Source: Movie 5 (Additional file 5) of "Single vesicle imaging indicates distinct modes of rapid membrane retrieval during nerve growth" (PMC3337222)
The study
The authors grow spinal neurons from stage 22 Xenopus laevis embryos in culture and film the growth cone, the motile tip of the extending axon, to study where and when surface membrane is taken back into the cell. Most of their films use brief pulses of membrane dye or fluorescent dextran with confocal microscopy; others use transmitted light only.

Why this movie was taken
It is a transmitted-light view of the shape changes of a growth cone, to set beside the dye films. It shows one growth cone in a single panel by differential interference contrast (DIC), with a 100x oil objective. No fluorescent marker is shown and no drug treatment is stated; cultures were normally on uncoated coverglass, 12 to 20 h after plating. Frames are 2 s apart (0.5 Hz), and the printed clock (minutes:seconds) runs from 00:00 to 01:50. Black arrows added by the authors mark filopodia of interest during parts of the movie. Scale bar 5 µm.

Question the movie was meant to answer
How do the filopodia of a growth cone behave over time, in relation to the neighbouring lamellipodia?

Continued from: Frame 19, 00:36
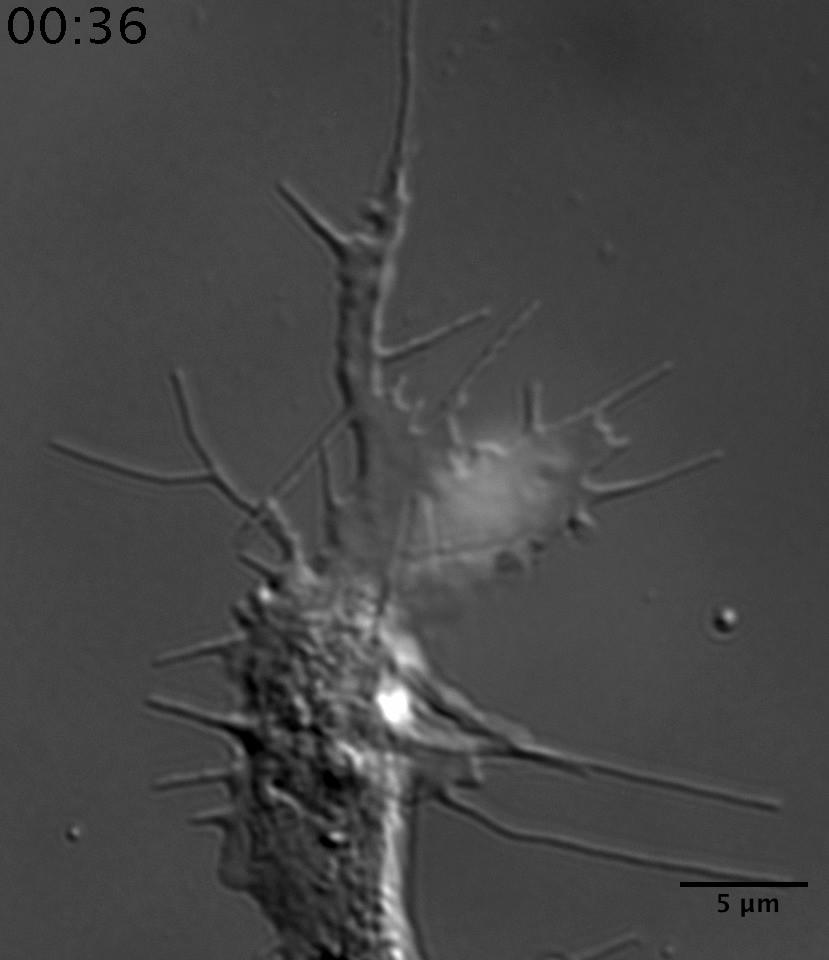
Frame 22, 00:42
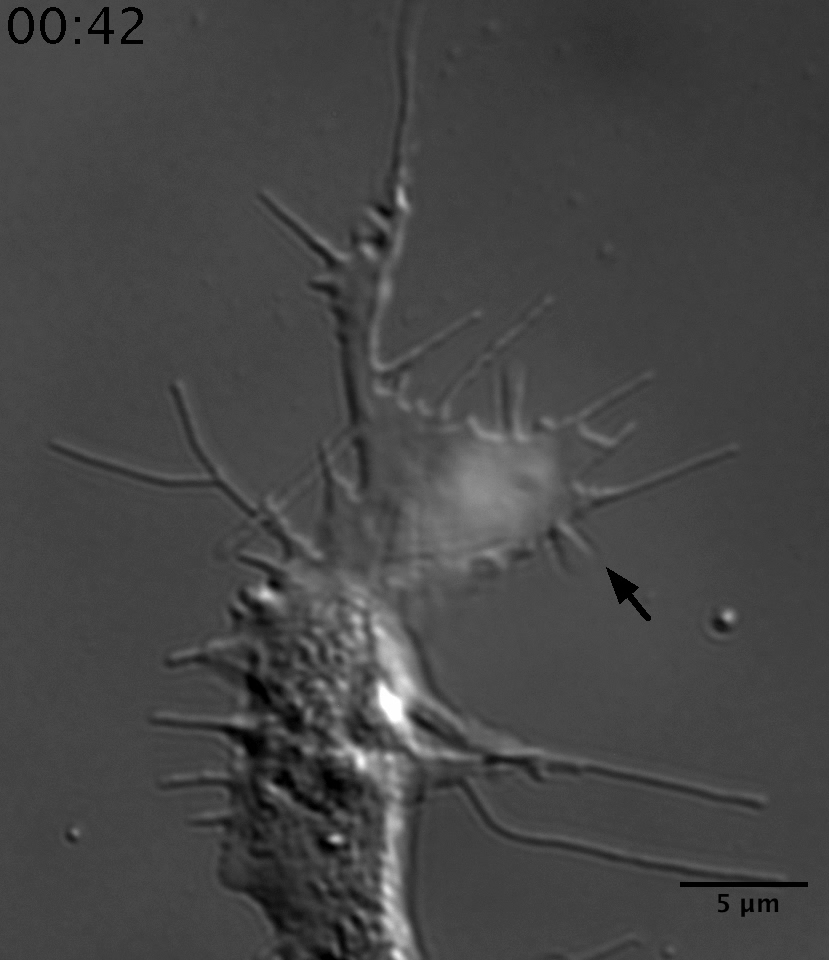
The growth cone starts new filopodia from the rear corner of its lamellipodium. A small bud there at 00:36 develops points, and by 00:42 has two short spikes, the newly arrowed one reaching about 1.5 µm. Because it lengthens steadily over successive frames, tip assembly outpacing retrograde flow fits better than a shaft swinging into focus. Filaments probably converge into bundles at this corner.

The front of the sheet meanwhile advances about 1 µm where it had been curled inward, and its margin evens out between short spikes, consistent with branched actin pushing slack membrane forward. A front spike also lengthens and appears paired. Sheet and filopodia therefore extend together here, unlike their local uncoupling earlier, although one nearby filopodium shortens.

The zipped right-flank pair's junction moves inward by about 1 µm as the gap narrows, suggesting continued zipping, while its tip withdraws about 0.5 µm. The steep lines within the sheet largely fade, so they were transient bundles or passed through focus.

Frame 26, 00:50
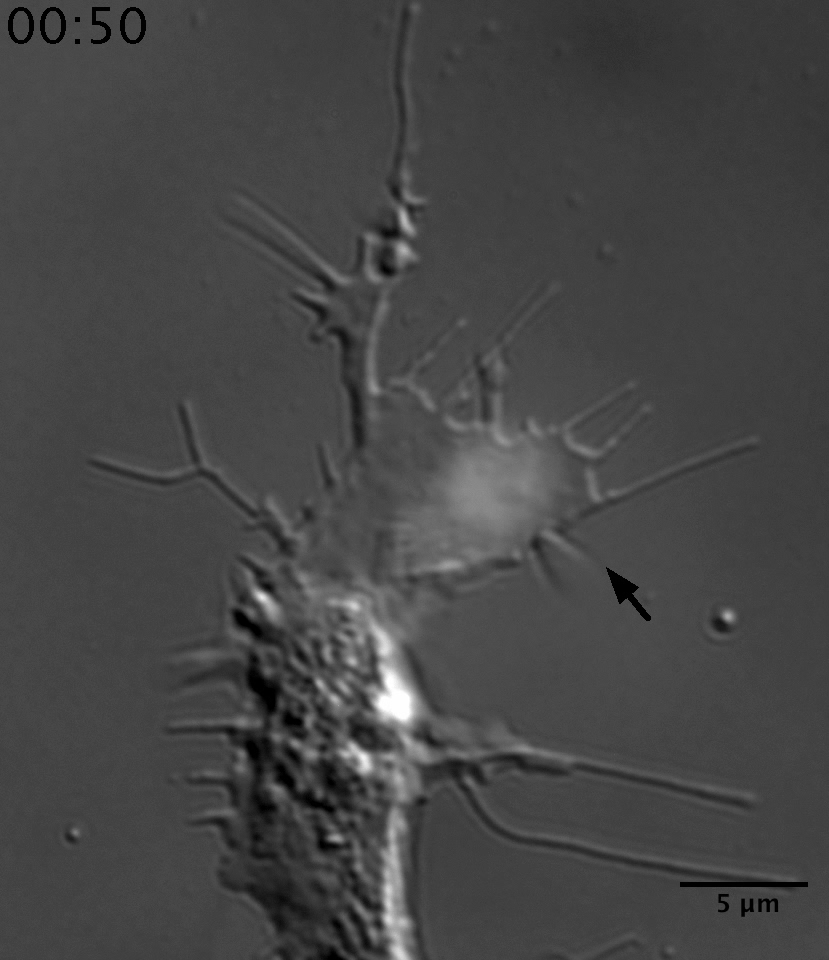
The growth cone extends its new rear-corner filopodia while the corner beneath them withdraws. The arrowed spike lengthens from about 1.5 to 2.2 µm, but its shared root with the second spike slips inward roughly 0.6 µm, so much of the gain is at the base, as the sheet draws back around bundles that keep assembling at their tips. Meanwhile the sheet's outer edge fills nearly 1 µm forward between neighbouring filopodia, so advance and withdrawal occur side by side.

The leading extension carries its side structures rearward. Its swelling and the adjoining filopodium's base slide back about 1 µm in 8 s, compatible with retrograde flow. The side spike on the other edge, whose root has crept along the extension by about 3 µm since the start, reaches the lamellipodium's front margin by 00:50 and becomes one of its front filopodia as its tip shortens.

Filopodia also merge. On the opposite front flank, the fork joining two filopodia moves outward about 0.7 µm as both free arms shorten, suggesting zipping plus retraction. The right-flank pair's root gap nearly closes while its tip withdraws another 0.5 µm. The doubled outline of the filopodium beside the leading extension, from 00:48, is probably defocus.

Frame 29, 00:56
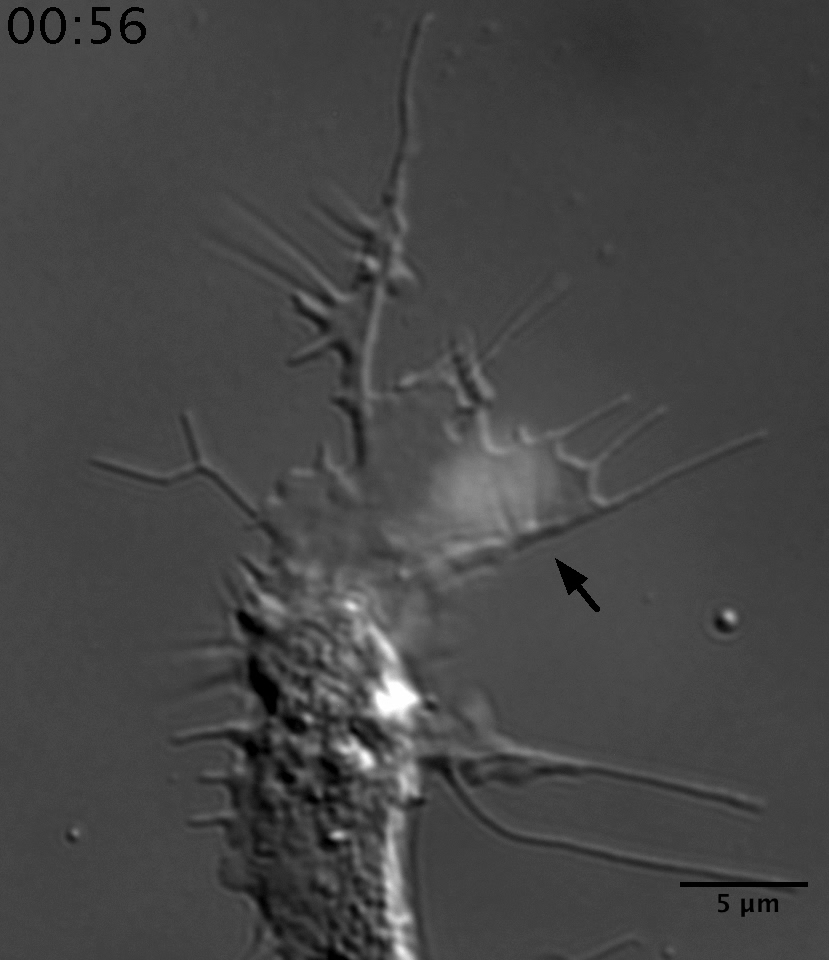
The growth cone probably folds its newest filopodia up and back over its own lamellipodium. The arrowed spikes blur and foreshorten at 00:52, collapse to a round knob on the margin at 00:54, as expected for shafts seen nearly end-on, and are gone by 00:56. Thin straight lines then run inward across the sheet from where they stood. Disassembly would not readily explain these lines, although ribs appearing independently within the sheet remain possible. The rear margin now runs straight, without the corner. Retrograde flow on the upper surface could drive such a swing by pulling at the roots, and growth-cone filopodia in three-dimensional films do rotate while being drawn back (PMC5736583). The steep lines at 00:36 may likewise have been folded filopodia.

On the opposite front flank, a scalloped veil about 1.5 µm deep spreads between spikes, probably by branched-actin assembly, while the nearby fork holds. At the leading extension, the swelling gives way to short oblique spikes, and the doubled filopodium splays wider toward its blurred tip. The pivoting right-flank filopodium looked the same before it sharpened into one shaft, so lifting off the glass is the simpler reading here too.

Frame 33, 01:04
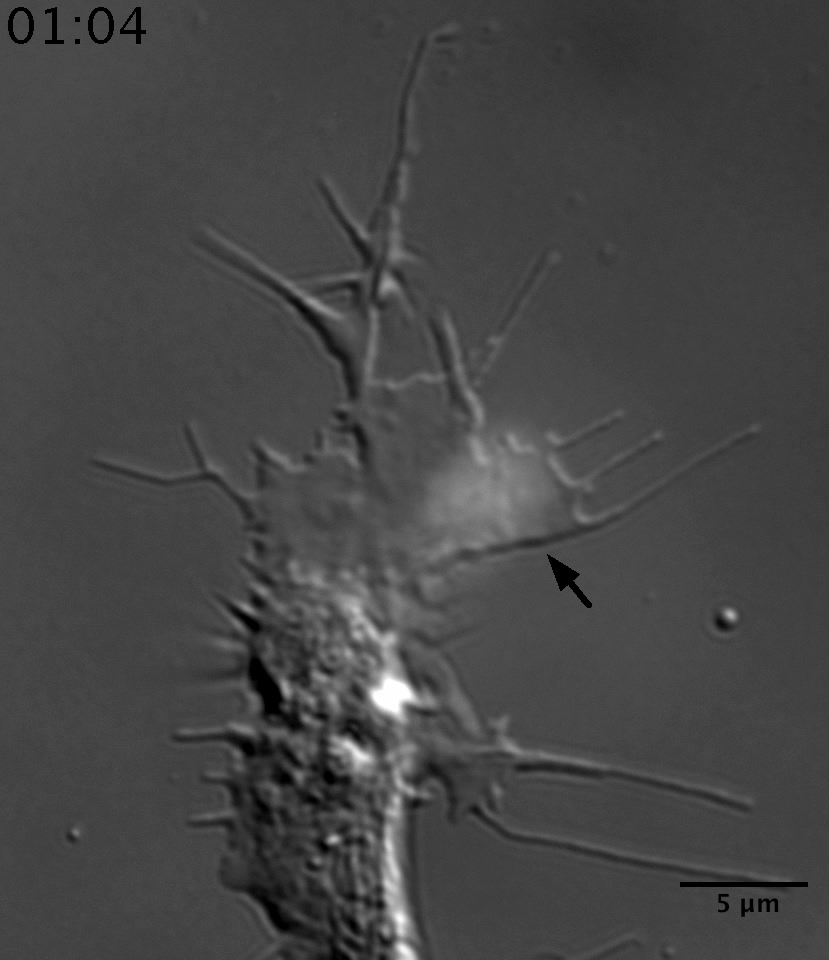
The growth cone spreads a new lamellipodium between its two long right-flank filopodia. The small fold at the base of the zipped pair widens, reaches the next filopodium by 01:02, and has a toothed margin by 01:04. That filopodium is split by the advancing veil: its free outer part now starts at the veil's corner and barely moves, while its dark root stays at the veil's rear edge and ends as a separate spike. The filopodium has been partly incorporated, probably by branched actin pushing membrane outward along it. The veil deepens by about 1 µm in 8 s, and since it began as a raised fold, some of this may be membrane flattening out. A ruffle-like band lengthens on the other side.

At the arrow, straight lines sharpen across the sheet at 00:58, then fade within 4–6 s as the margin smooths. This fits folded-back filopodia merging with the sheet, though leaving focus remains possible.

On the opposite front flank, the veil advances about 1 µm. The doubled filopodium beside the leading extension abruptly sharpens into one shaft at 01:02 and is slightly doubled again at 01:04, so a single filopodium is probably moving through focus.

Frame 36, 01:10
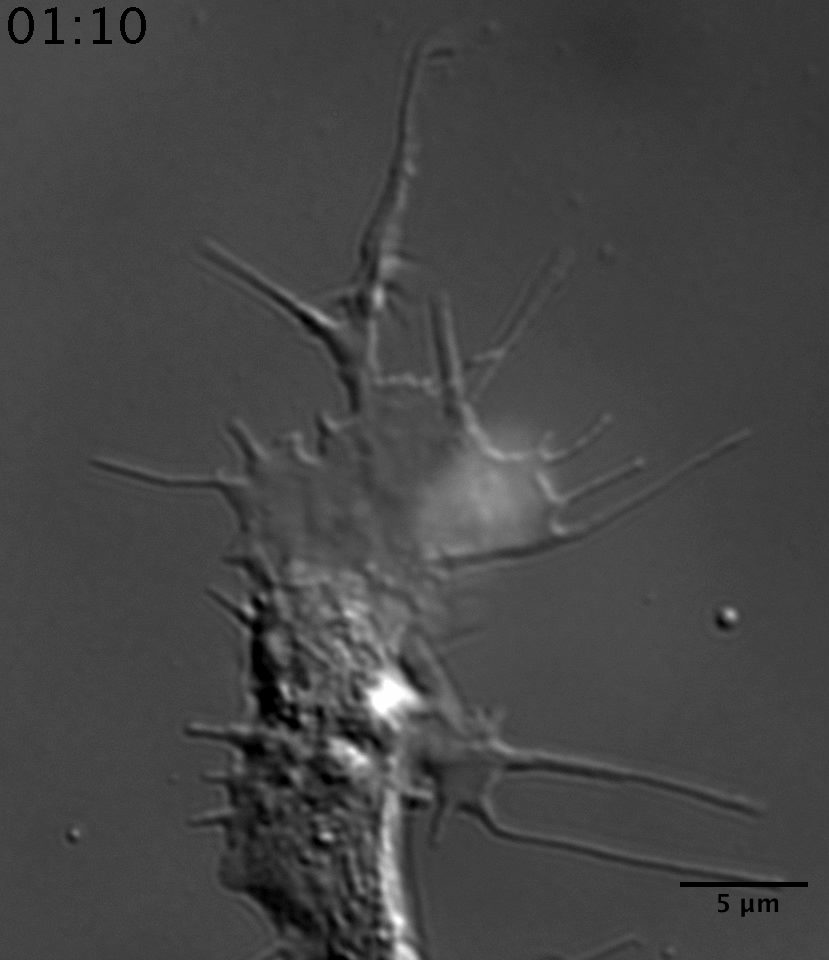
The growth cone turns toothed, folded margins into smooth arcs strung between filopodia. In the new right-flank veil, membrane fills in behind a concave edge linking the zipped pair to its neighbour, leaving one tooth as a short rearward spike. The front margin smooths similarly. Branched actin probably fills these gaps, while membrane tension evens the edge.

At the arrowed side of the lamellipodium, the outer corner and filopodial roots slip inward about 0.8–1 µm, yet the longest filopodium's tip withdraws only about 0.4 µm. Pulling from the base, as actin flow or myosin would do, fits better than tip disassembly alone. The opposite front margin spreads outward by over 0.5 µm, and its corner spike lengthens.

Two free filopodia vanish within single 2 s steps: the upper one beside the leading extension by 01:06, and the fork's short arm by 01:08. Losing roughly 2–3 µm that quickly is too fast for ordinary tip disassembly; they probably folded against neighbours or left focus.

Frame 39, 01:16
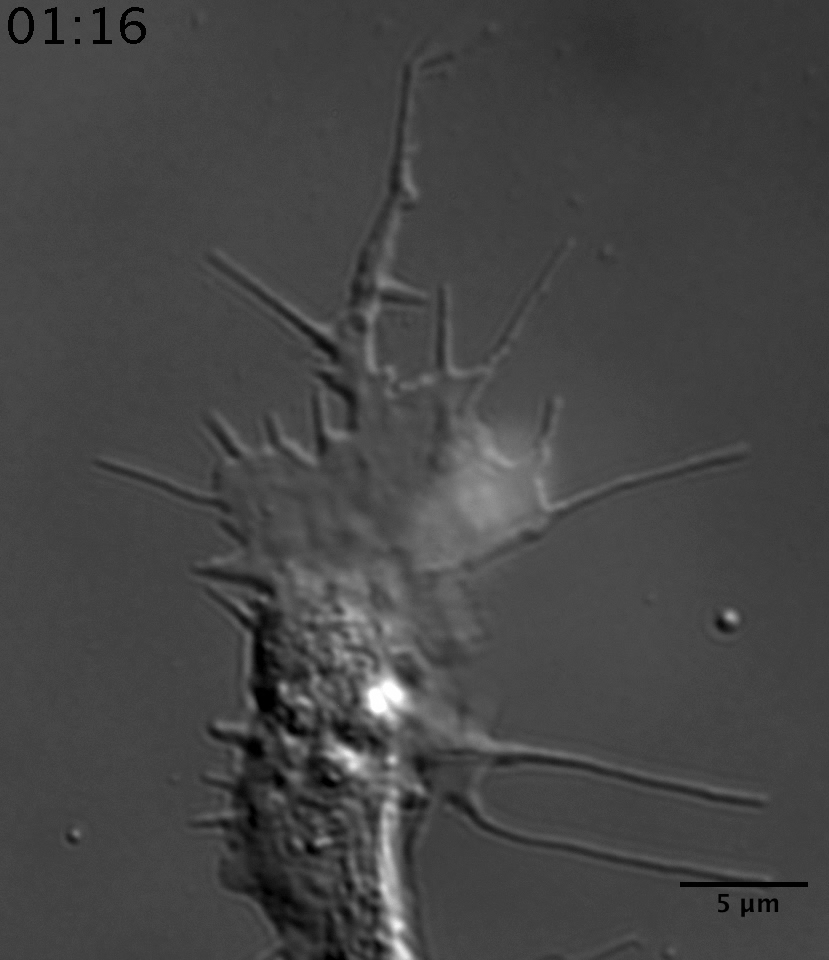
The growth cone absorbs another filopodium by lateral merging at the lamellipodium's outer corner. Between 01:12 and 01:14 the middle filopodium stops being separate, and the longest one now leaves the sheet from its root. The longest tip keeps its reach but sweeps about 0.6 µm rearward, so zipping of two bundles fits better than tip disassembly. The shorter filopodium beside them swings upright by 01:16, if it is the same shaft.

On the opposite front flank, the hooked margin becomes three straight spikes while the sheet spreads about 0.7 µm, shortening the long filopodium's free part from its base as its tip stays put. Bundle assembly and sheet advance are coupled here. A spike behind it gains over 1 µm.

The right-flank veil reverses: its teeth disappear and its edge retreats, exposing more of the rear filopodium's root while both long shafts persist. Filopodia therefore outlast the sheet strung between them; the slack membrane could be flattened or internalised.

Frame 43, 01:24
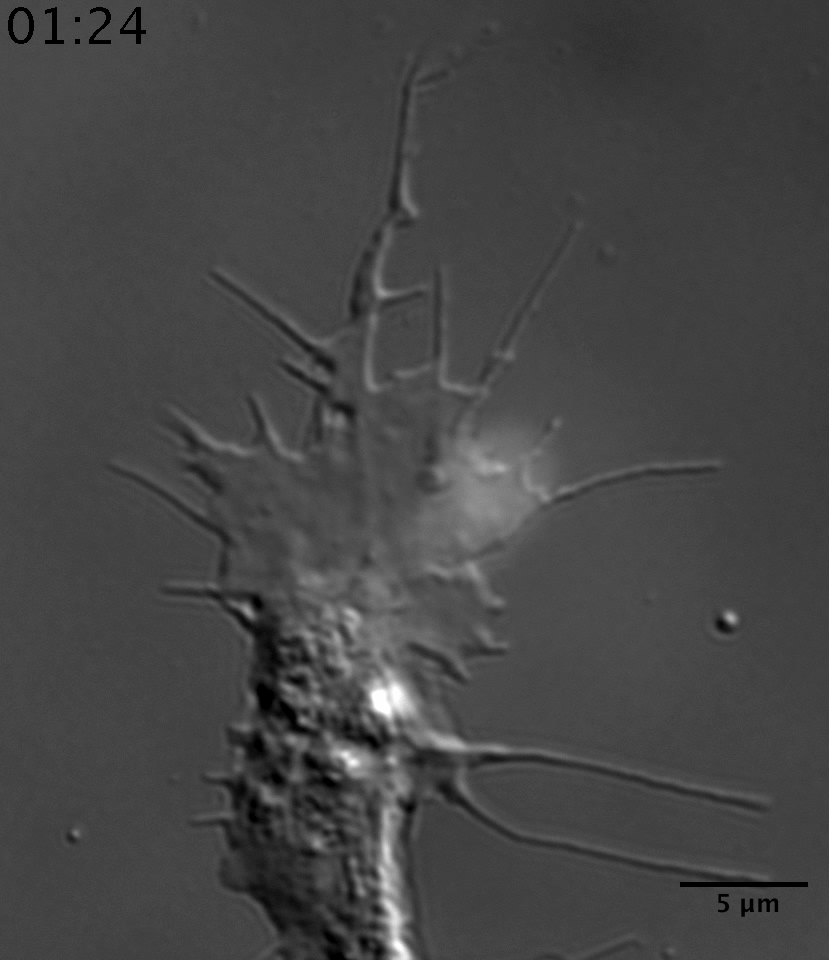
The growth cone spreads a new toothed lamellipodium into the bay between the front sheet and the zipped right-flank filopodia. Its folds were blurred at 01:16 and sharpen from 01:20 into a fan with short spikes, so an existing ruffle probably settled toward the glass, with actin assembly also extending it.

On the opposite front flank, the sheet's corner advances about 1.3 µm and a spike behind it lengthens by over 1 µm. Between them, the long filopodium's root slips rearward while its tip withdraws about 0.6 µm. One front spike disappears into a small boxed fold, again showing sheet capture.

At the lamellipodium's outer corner, the longest filopodium bends and its tip withdraws about 1 µm, probably losing tension or tip assembly. Nearby, a rounded bump appears at 01:18 and moves inward nearly 1 µm by 01:24, as retrograde flow would carry it. It may be a membrane fold or a large forming vesicle; DIC cannot tell whether it is sealed.

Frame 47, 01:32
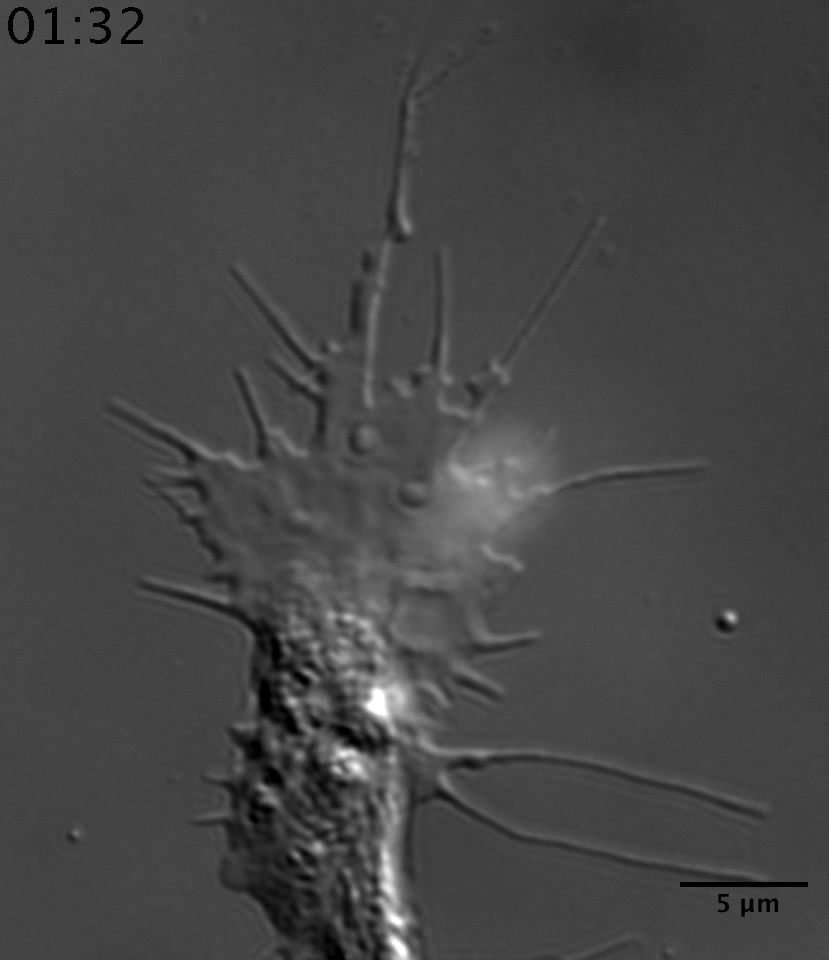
The growth cone fills its opposite front flank with sheet, taking in a long filopodium as that filopodium withdraws. The filopodium's tip pulls in by nearly 2 µm in 8 s, about half of it by 01:26, while the sheet's margin spreads out beneath the shaft. By 01:30 the shaft has become the edge, which then crinkles into teeth. Retraction and sheet spreading along the bundle therefore act together. The corner spike just ahead does the opposite, its tip gaining over 2 µm, partly because its root is carried outward. The filopodium behind it tilts forward as its forked root closes into one thicker shaft.

Within the front sheet, the rounded bump sharpens into a disc about 1 µm wide and moves inward almost another micrometre. A second disc appears from 01:28 near the vanished boxed fold. Forming macropinosome-like vacuoles now seem likelier than simple folds, though sealing remains unproven.

The leading extension's side spike swings against its shaft and disappears, probably by zipping. Near the right flank, the toothed fan extends another spike by about 1 µm, while the longest outer-corner filopodium withdraws slightly.

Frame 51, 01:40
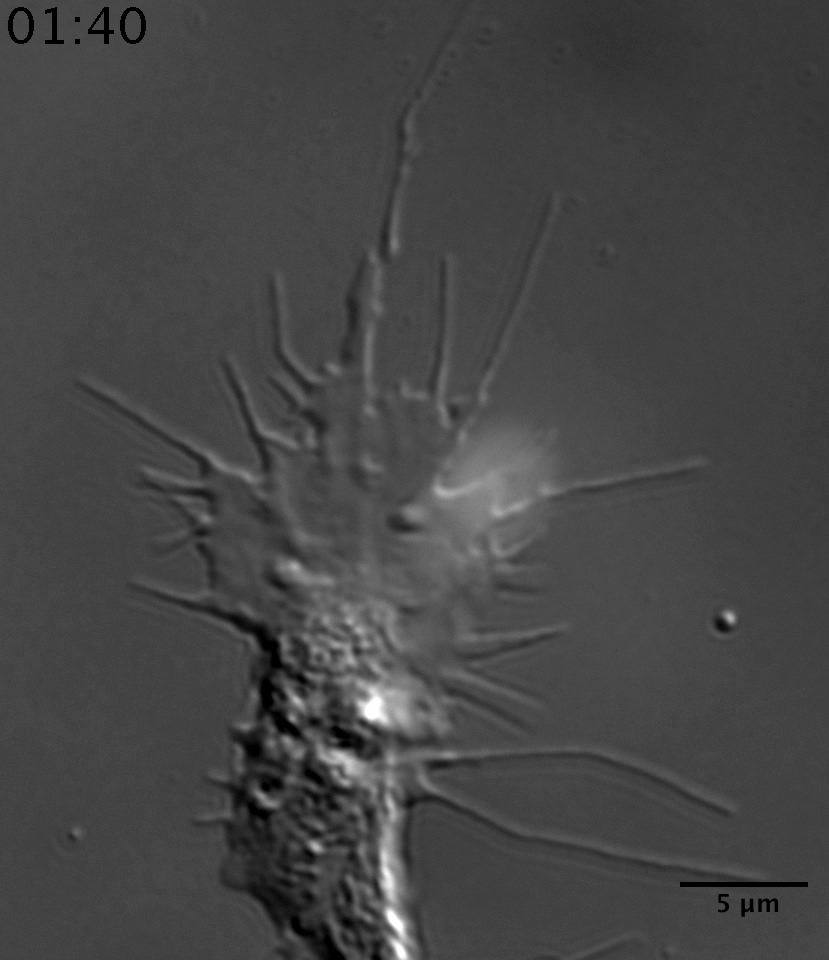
The growth cone keeps carrying both disc-like structures inward. The disc near the outer corner moves about 1 µm toward the central domain in 8 s and becomes more raised and elongated. The second moves just as far or slightly farther, roughly 0.12–0.15 µm per second for the pair, so both probably ride the same retrograde flow. It loses relief, however, appearing as a crescent by 01:34 and a faint remnant by 01:40. It may be a fold reopening, or a vacuole emptying or leaving focus, so a macropinosome is less certain for this one.

The front filopodium next to that outer corner almost disappears at 01:36 and is sharp again by 01:38, its tip nearly 2 µm nearer the leading extension. It probably lifted and swung rather than disassembling and regrowing.

On the opposite front flank, the corner spike gains about 1.4 µm with its root nearly still, so tip assembly now dominates there. The right-flank fan's spikes also lengthen by 1 µm or more. Just behind them, the nearer long filopodium kinks and its tip withdraws about 1.4 µm, suggesting lost tension, while its neighbour stays extended.

